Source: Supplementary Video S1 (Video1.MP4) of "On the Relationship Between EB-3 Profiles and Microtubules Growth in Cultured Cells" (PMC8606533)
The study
The authors film fluorescent EB-3, a protein that binds the growing plus ends of microtubules and appears there as "comets", in cultured human cells (HT1080 and U-118). They use automated tracking and modelling to study comet shape, comet length and microtubule growth, with and without low-dose nocodazole.

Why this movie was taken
It is a time-lapse of EB-3 comets, linked to the figure on raw and background-subtracted images. The cell is probably an untreated HT1080 cell expressing EB-3-TagRFP, shown in grey (brighter means more EB-3 signal); the caption does not state cell type or treatment. It is one enlarged panel with a near-black background, probably after filtering. The axes are numbered without units; raw pixels were 103 nm, but the display may be rescaled. The red line and small blue circle are not explained; the line is probably a tracking overlay. Images were recorded every 500 ms in a single focal plane; many movie frames are repeats, and no clock is printed.

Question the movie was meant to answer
How do the position, shape and brightness of individual EB-3 comets behave over time?

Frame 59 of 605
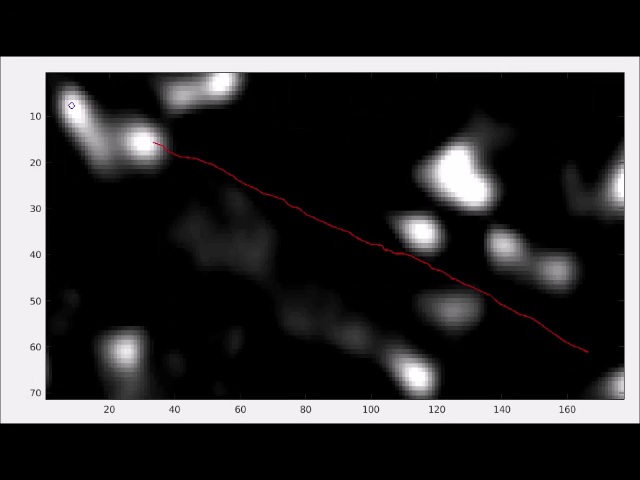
The patch of cytoplasm probably belongs to an HT1080 cell and contains microtubules, stiff tubes of tubulin that themselves stay dark; only their growing plus ends show, through bound EB-3-TagRFP. From other work, EB-3 binds a nucleotide-dependent lattice state near the tip, exchanges within a second or so, and loses its sites as the tubulin behind the tip hydrolyses its GTP and matures. A growing end therefore carries a travelling comet, brightest near the tip and fading rearward, which dims when growth stalls or the end shrinks. The experiment asks how steadily single comets keep their path, shape and brightness as their microtubules grow.

At this moment many microtubule ends hold EB-3 at once, with about a dozen distinct spots in view, consistent with an actively growing array. Some are compact and others drawn out, such as the one under the small marker, whose dim side almost touches a rounder neighbour at one end of the probable track line. The brightest, angular patch is probably two or more ends lying too close to resolve rather than one heavily loaded tip. The diffuse faint patches could be weakly loaded, stalled or out-of-focus ends, or filtering residue. One frame cannot give growth direction or speed.

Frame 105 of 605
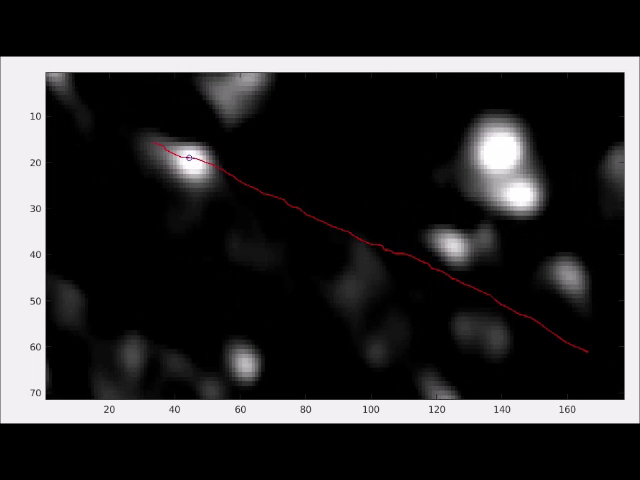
The tracked microtubule is growing steadily along the plotted line: its EB-3 comet advances tip-first and stays bright, with a dimmer tail behind, as expected if new EB-3 sites form at the tip while older lattice matures and loses them. The marker now follows this comet, so the line is its path rather than that of the elongated neighbour marked earlier. That neighbour moves the opposite way and leaves the field with its tail trailing, so the two microtubules are oriented oppositely here.

The brightest patch separates into two comets, supporting the earlier guess of unresolved overlapping ends; both move on along slightly diverging paths. Just beyond them, one end of a close pair fades away while its partner persists. Its microtubule probably stalled or began shrinking, though leaving the focal plane would look the same. In the last image a faint spot shows again near that place, now just ahead of the comet below the patch; it may be the same end or another. Elsewhere a faint spot brightens and starts to travel, probably an end resuming growth or entering focus. Individual ends thus gain and lose EB-3 independently.

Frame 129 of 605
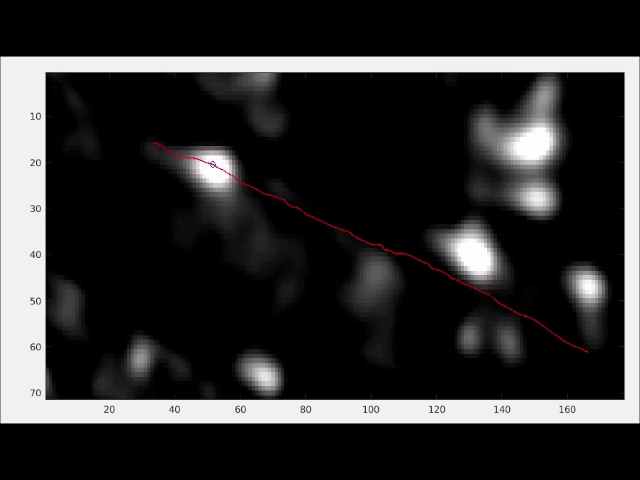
The tracked microtubule keeps growing: its EB-3 comet moves a short, similar distance at each new image, and its saturated core enlarges. Its tip therefore probably carries somewhat more EB-3, from a longer stabilising cap or better focus. Comets near the far end of the line and in the lower cytoplasm advance in roughly the same direction and also brighten, so much of this local array shares an orientation.

The comet just below the original bright patch changes most. It advances into the faint spot ahead of it, passes through a triangular shape, then becomes one bright elongated spot. Two ends probably overlap, but the signal there roughly doubles, too much for simple summing of the two earlier spots, so one end may also have gained EB-3 or come into focus. The faint spot may be the end that faded earlier, reloading, or a different one. The surviving partner of that faded end stays separate, brightening as it grows toward the field edge.

The two ends from the original bright patch separate further; the lower one dims slightly. The upper gains a dim arm and leaves a weak shoulder behind, probably other unresolved ends.

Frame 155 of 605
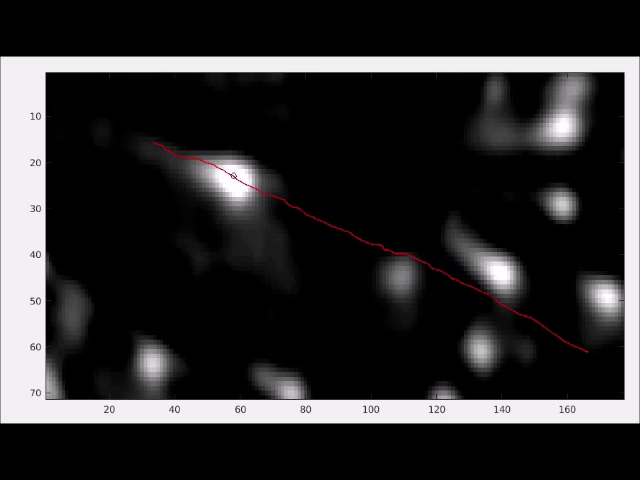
The local microtubule array keeps growing mostly in one direction, but its ends differ in both speed and EB-3 load. The tracked microtubule extends along its path with its core still saturated and a long dim tail behind, so its tip keeps gaining binding sites while older lattice loses them. Several neighbours advance somewhat farther, whereas the lower pair moves less.

The elongated spot left by the merger below the bright patch narrows and resolves into a bright leading head with a fading trail, so its earlier gain was transient. Probably two overlapping ends are separating, the slower one losing EB-3 as it lags; a single comet stretched by faster growth could look similar.

The upper comet dims as it pulls away from its weak shoulder, supporting the idea that the shoulder belongs to other ends. The lower one loses its trailing side and becomes compact. In the lower pair, one end brightens while its partner nearly fades, so EB-3 loading changes end by end rather than across the whole cell, although focus shifts could contribute.

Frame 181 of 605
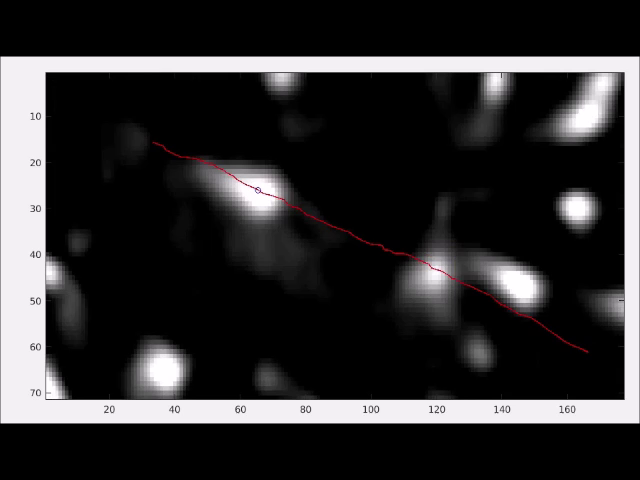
Growth and EB-3 loading vary separately between neighbouring microtubule ends. The tracked microtubule keeps extending along its path, with a shorter first step, then fairly even ones, and its core stays saturated. A weaker comet farther along the line covers slightly more distance while brightening and gaining faint arms. It is probably collecting EB-3 as its cap lengthens, although overlapping ends or better focus could add signal.

The comet that had merged with the faint spot advances while the rear of its trail fades, leaving a shorter tail. No separate lagging spot emerges, so my two-end explanation is weaker: older lattice of one microtubule losing its EB-3 sites would also fit.

The upper comet regains brightness and joins its brightening arm, while its compact lower neighbour brightens late, after slowing. In the lower pair, the remaining end barely moves and dims, with slight recovery at the end, as expected if growth paused; defocus remains possible.

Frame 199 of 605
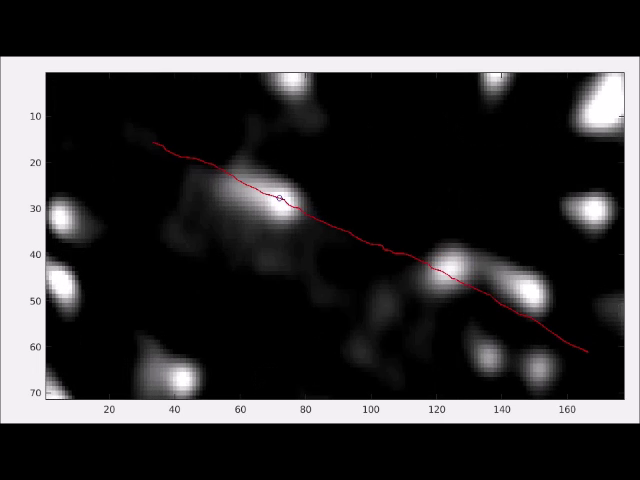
The array keeps adding growing ends while established ones advance unevenly. The tracked microtubule takes two short steps and then a longer one, yet its saturated core shrinks as the tail spreads and dims. Over these few images, the faster step brings no brighter tip: the binding-site region may be changing length behind a variable tip, although small errors in locating the comet could also make the steps look uneven.

Near the far end of the line, a new comet appears, strengthens and barely advances, probably an end starting to grow or being rescued, or coming into focus. At the opposite edge, a faint end becomes a bright comet moving away from the main direction, while a neighbour enters the field the other way, so orientations here are mixed.

The weaker comet on the line loses its arms, dims, then becomes compact and brighter as it finally advances. Its earlier brightening therefore probably included overlapping signal, not just a lengthening cap.

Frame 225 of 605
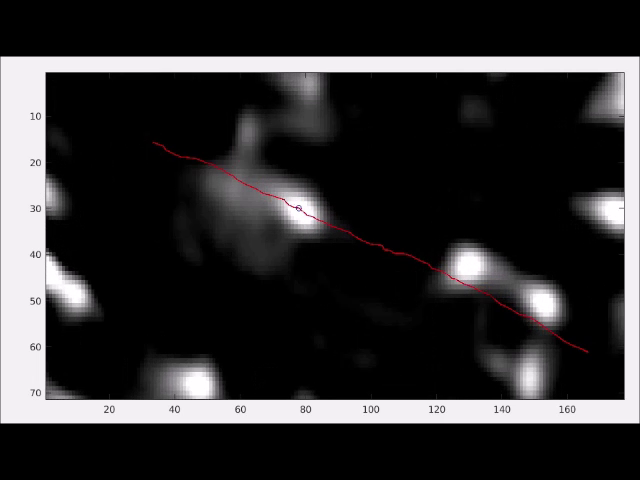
The tracked microtubule keeps growing in small, uneven steps while the EB-3 at its tip separates from the signal behind it. Its head becomes compact and strongly saturated again, whereas the elongated tail breaks down into a broad, dim haze. Older lattice is probably losing its EB-3 sites, but that haze is wider than one microtubule, so part of it probably comes from other weakly loaded or out-of-focus ends, and not all of the earlier "tail" belonged to this tip.

The comet farther along the line brightens to saturation as it advances, then almost stops yet stays bright. EB-3 load therefore does not simply follow the latest growth step; a stabilising cap may outlast a brief pause, though focus may contribute. The comet ahead of it keeps advancing, so slowing is local to one end.

Near the line's far end, the newer close pair diverges in loading: one end brightens and shifts slightly toward its dimming partner, against the main direction.

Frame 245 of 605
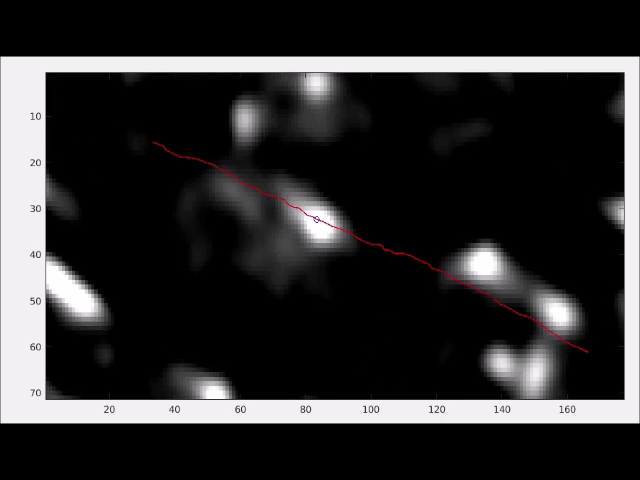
The tracked microtubule keeps growing at a fairly even pace, and its EB-3 comet stretches along the path behind a saturated head, a shape that fits one lattice losing its sites rearward. The broad haze behind it breaks into faint patches. Its arm separates into a compact, brightening spot that moves away across the main direction, supporting the idea that other ends contributed to the haze.

The comet farther along the line starts advancing again after its near-stop, covering about as much distance as the comet ahead of it. Having stayed bright throughout, this end probably paused without losing its stabilising cap, though a small locating error could exaggerate the pause.

In the close pair near the line's far end, the faded partner regains EB-3 as a compact spot while its neighbour dims slightly at the end. The earlier fading was therefore temporary, from renewed growth or returning focus. At the opposite edge, a long, saturated comet extends into view in the main direction.

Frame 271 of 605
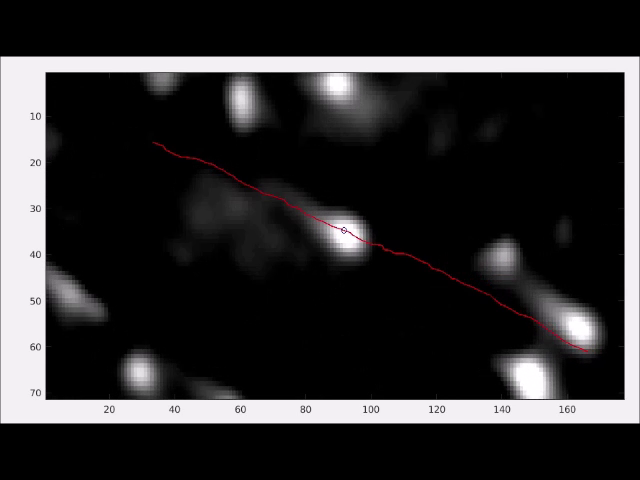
Several microtubule ends lose EB-3 over this interval while the tracked one keeps growing in nearly even steps. Its comet becomes a rounder, still saturated head on a narrow fading tail, whereas the broad haze behind it briefly strengthens and then thins without following the tip. That supports the haze belonging mostly to other ends or to out-of-focus signal.

The comet farther along the line advances only slowly and fades from saturation to weak, so its earlier resumption did not last. Binding sites are probably maturing faster than slow growth replaces them, though it could also be leaving focus. The comet ahead of it keeps growing and gains a long tail. At the opposite edge, the long comet dims along its length while its tip hardly advances, as expected for a stalling end.

Near the line's far end, one comet of the close pair brightens, moves into its partner and merges into one saturated spot, so individual loads can no longer be read. In the lower cytoplasm, a new comet appears, brightens and travels in the main direction, probably fresh or rescued growth, or an end entering focus.

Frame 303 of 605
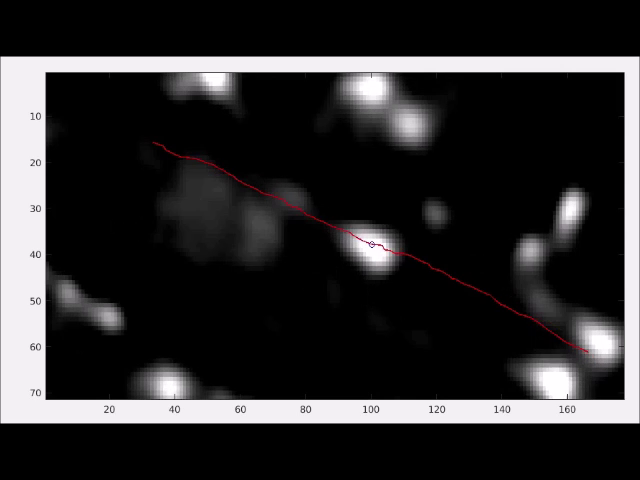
The tracked microtubule keeps growing, with a longer final step, and its saturated core elongates along the path while the far part of its dim tail is cut off. That part stays behind as a separate faint spot, so it probably belonged partly to another end, though patchy EB-3 loss from ageing lattice would also fit.

Other ends switch toward active growth. Farther along the line, a nearly stationary faint spot brightens as it starts moving across the main direction, suggesting that resumed assembly is rebuilding its binding sites, although better focus could contribute. Beside the upper comet, part of a haze condenses into a bright spot travelling in the main direction, so some haze can hide real ends.

The weak comet on the line keeps creeping forward, dims further, then partly recovers, so its earlier fading was not the start of lasting loss. At the opposite edge, the dimming long comet resolves into two compact spots, only the front one advancing; it was probably two ends rather than one stalling comet.

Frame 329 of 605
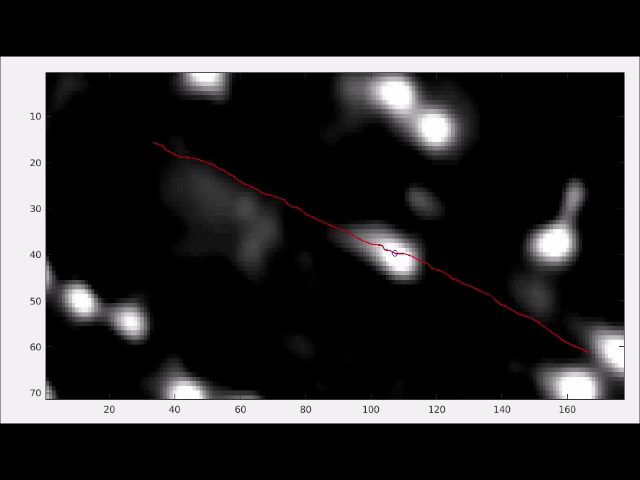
Growth speed differs from end to end, and several ends load more EB-3. The tracked microtubule takes a longer step, then shorter ones, while its head stays saturated and a dim tail re-forms behind it. Modest slowing therefore does not visibly unload the tip, though saturation could hide small losses. The faint spot left behind does not advance and mostly fades, which fits ageing lattice or a weakly loaded end.

Beside the far half of the line, a moderate comet brightens to saturation and advances about as far as the tracked one, leaving its curved trail as a fading patch. Its neighbour loses EB-3 and shrinks to a thin arm, barely moving. Probably one end is rebuilding its cap while the other stalls, though focus shifts could contribute.

At the opposite edge, both spots now brighten and advance, the front one faster, so the rear one was probably a paused end. The newer upper comet also brightens while keeping pace with its neighbour. Not every end points this way: a faint spot beside the tracked comet creeps backward without lasting gain in EB-3.

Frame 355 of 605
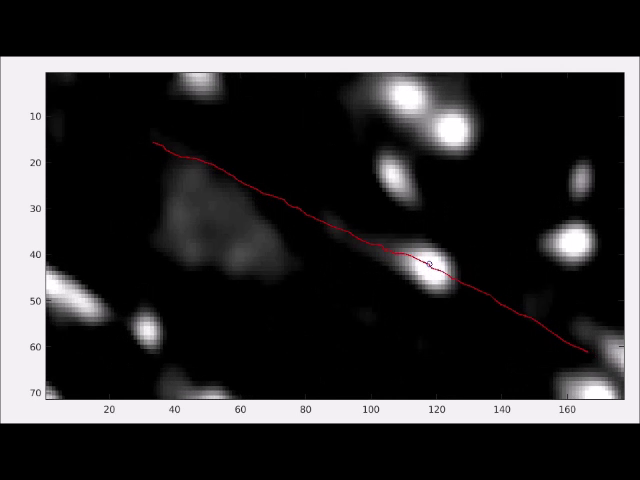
Microtubules growing against or across the main direction now gain EB-3, so the array's mixed orientation becomes plainer. The faint spot beside the tracked comet keeps moving backward, away from the line, and brightens nearly to saturation as it travels. Its end is probably rebuilding its cap during sustained growth, though it could also be entering focus.

The tracked microtubule keeps growing in fairly even steps. Its saturated core shrinks briefly, then enlarges, without a matching change in step size.

Beside the far half of the line, the thin arm I read as a stalling end becomes a compact spot, moves away, brightens and then dims, so it was still capable of growth. Its saturated neighbour advances only about half as far as the tracked tip, so a high EB-3 load does not require fast growth.

At the opposite edge, the rear spot hardly advances, and a comet entering behind it blends into one streak, probably overlapping ends rather than one lengthened comet.

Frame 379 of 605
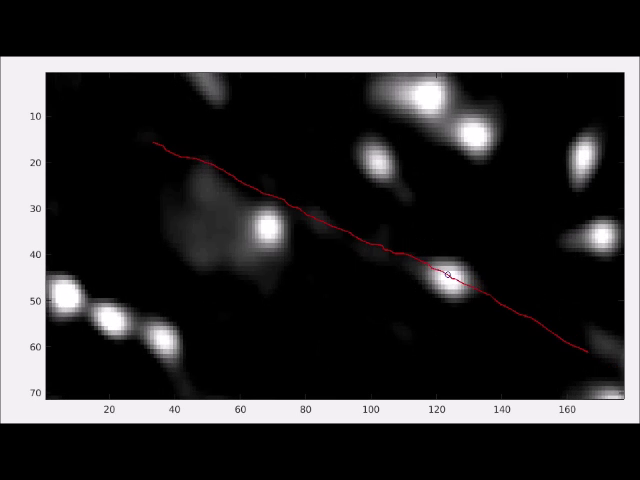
Microtubule ends gain EB-3 in two places while the tracked one grows on in small steps that lengthen slightly. Its core contracts only at the end, so the faster step again brings no heavier load.

Within the haze behind it, a faint bar condenses into a compact, saturated spot over the last two images, shifting only slightly. An end there probably began growing or was rescued, assembling a fresh cap, though entry into focus could look as abrupt.

At the opposite edge, the streak resolves into two comets, confirming overlapping ends. With the front comet they form a file of three advancing in the main direction, all bright, perhaps along a shared path.

Beside the far half of the line, the dimmed spot fades a little more, then brightens strongly as it resumes movement, as if renewed growth were rebuilding its cap. Its saturated neighbour does the reverse: it now outpaces the tracked tip while its core shrinks ahead of a dim tail, further separating EB-3 load from growth speed.

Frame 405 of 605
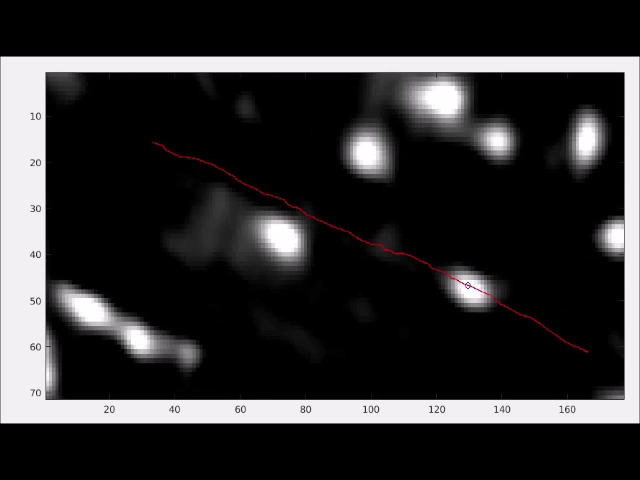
The end that lit up within the haze is now growing: its EB-3 spot barely shifts at first, then moves off in the main direction while its core enlarges. This favours true rescue or new growth with a cap being built, although focus could still contribute to the gain.

Behind the tracked tip, the dim tail stretches, breaks away and nearly vanishes while the saturated head keeps advancing, as expected for older lattice losing its EB-3 sites. The backward-growing comet sheds its trail similarly: a remnant separates and disappears at once. That comet then brightens as it slows almost to a stop, perhaps because a cap outlasts slowing, or because another end overlaps it.

In the file of three, the front end dims early and almost stops while the middle one closes in, then its weak spot shows well ahead in the last image. It probably paused as its binding sites matured and then resumed, though such a jump could also mean that another end has taken its place. The rear comet elongates and closes up behind them. Beside the far half of the line, the formerly dimmed spot brightens further as it moves away from the line.

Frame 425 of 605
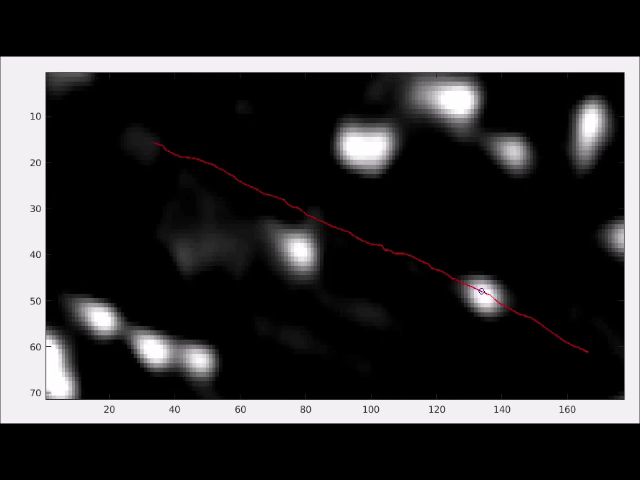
The nearly stopped backward-growing comet now favours the second explanation from my last note: its saturated patch enlarges with hardly any shift, then broadens into a two-lobed shape. Two ends probably overlap there, so its brightening need not reflect a cap outlasting slow growth.

The tracked microtubule almost pauses for one image, then resumes ordinary steps. Its head dims a little during the pause, is weakest in the next image although growth has resumed, and then starts to recover. Binding sites probably matured while fewer were added, and the cap took a moment to rebuild; focus or locating error could contribute. The end that lit up within the haze keeps growing in shortening steps as its core contracts, so its early gain in EB-3 was not sustained.

In the file of three, the front end reloads EB-3 while still advancing, so its dimming was temporary and did not lead to lasting loss. The rear comet contracts to a compact head with a fading tail, and spacing changes little, consistent with similar growth rates. Beside them, a large saturated patch expands into view, probably one or more additional growing ends.

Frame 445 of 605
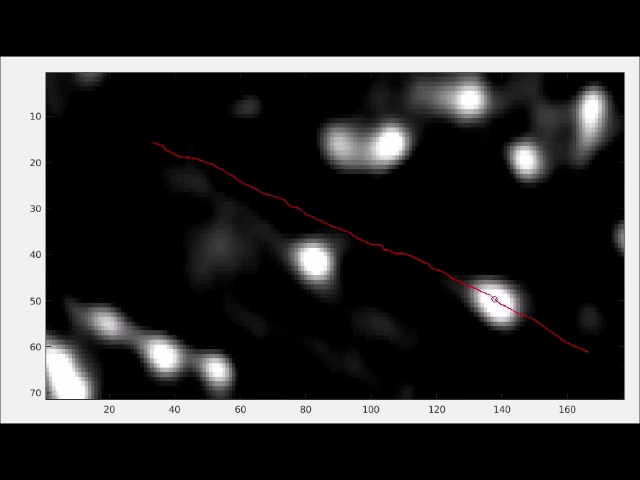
The brightened backward-growing comet now proves to include a second end. Its two-lobed patch splits into a dimming spot that moves on backward, about as fast as the tracked tip, and a compact, saturated one that advances in the main direction. The earlier near-stop and brightening therefore came largely from overlap. No forward-moving comet had been seen approaching that place, so the second end probably began growing there, by rescue or new nucleation, or came into focus. The backward end dims without slowing, so some of its loss is probably just its separation from the overlapping signal.

The tracked microtubule keeps growing in small, fairly even steps while its saturated core enlarges. The pause therefore did not lead to catastrophe, and its tip probably rebuilt its binding sites. The end born in the haze also regains a large, compact core while taking a short last step, so its decline in EB-3 was temporary and its load again does not follow speed.

In the file of three, the front end brightens and advances with the middle one, whereas the rear end dims and lags. Their similar growth rates did not last; the rear end is probably slowing as its cap shortens.

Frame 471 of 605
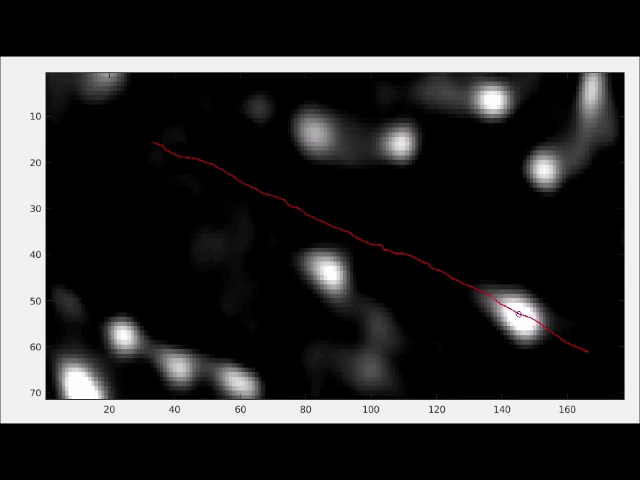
The backward- and forward-growing ends that had overlapped now separate fully, and the dim bridge between them fades. The backward-growing end moves almost as far as the tracked tip and holds a moderate, broad EB-3 signal after slight early dimming, so it is still growing well. Its forward-growing neighbour advances less than half as far while its saturated core shrinks and dims, probably because binding sites mature faster than slow growth replaces them, though defocus is possible.

The tracked microtubule grows on in slightly uneven steps, its saturated core stretching along the path. The end born in the haze does the reverse: its steps shorten and its core contracts, so here load and speed fall together.

In the file of three, the rear end regains a compact, bright head and roughly matches the middle one's advance, so its slowing was temporary. The middle end dims late without stopping, while the front end advances farthest despite fluctuating brightness.

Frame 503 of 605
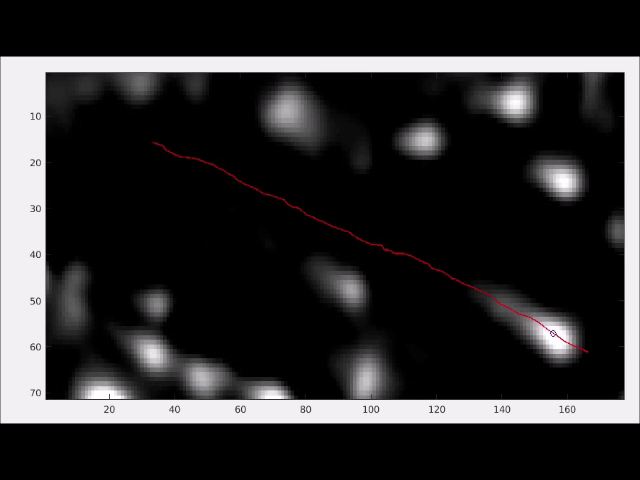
The local array keeps growing, and ends that had slowed pick up again. The forward-growing end that emerged from the overlap hardly moves at first, then advances in lengthening steps, so its slowing was a pause rather than the onset of shrinkage.

Nearly all comets dim together midway and then largely recover; separate microtubules would hardly do this at once, so focus, illumination or display scaling probably contributes. The end born in the haze keeps about its earlier pace, but it dims before the shared dip and stays dimmer than before when its neighbours recover, so its loss of EB-3 is more likely real and again unrelated to speed.

The tracked microtubule keeps advancing, with one short step and then longer ones, and its tail lengthens, as expected if binding sites persist in lattice laid down faster. In the lower cytoplasm, diffuse signal condenses into a nearly stationary spot, and another small spot separates beside the rear comet of the file, probably ends starting growth or entering focus.

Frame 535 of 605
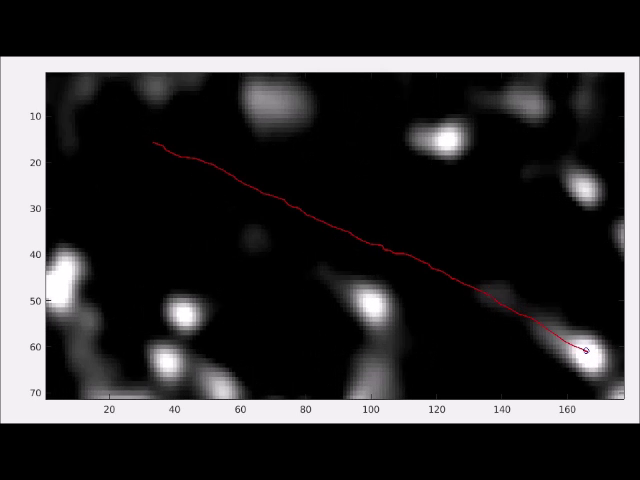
The small spot that separated beside the rear comet of the file now proves to be a growing end: it loads with EB-3 to saturation and advances almost as far as the tracked tip, as expected if sustained assembly is building a cap. The rear comet covers only about half that distance, ending compact with a shorter tail. The tracked microtubule reaches the end of its plotted path with its head still saturated and a full-length last step. Its far tail stays behind as a faint, separate patch, probably older lattice losing its last EB-3 sites.

The end born in the haze reloads strongly while advancing less than the tracked one, so the lasting decline I inferred was temporary. The signal that condensed in the lower cytoplasm first brightens to saturation as it shifts toward the lower edge of the field, then spreads and fades; its end may have reloaded before stalling or leaving focus. In the upper cytoplasm, one comet slows and fades late while its neighbours stay bright, suggesting an end losing its cap, although defocus is possible. At the trailing edge, an entering comet merges with a spot that splits from a faint elongated patch there, making one saturated patch, probably overlapping ends.

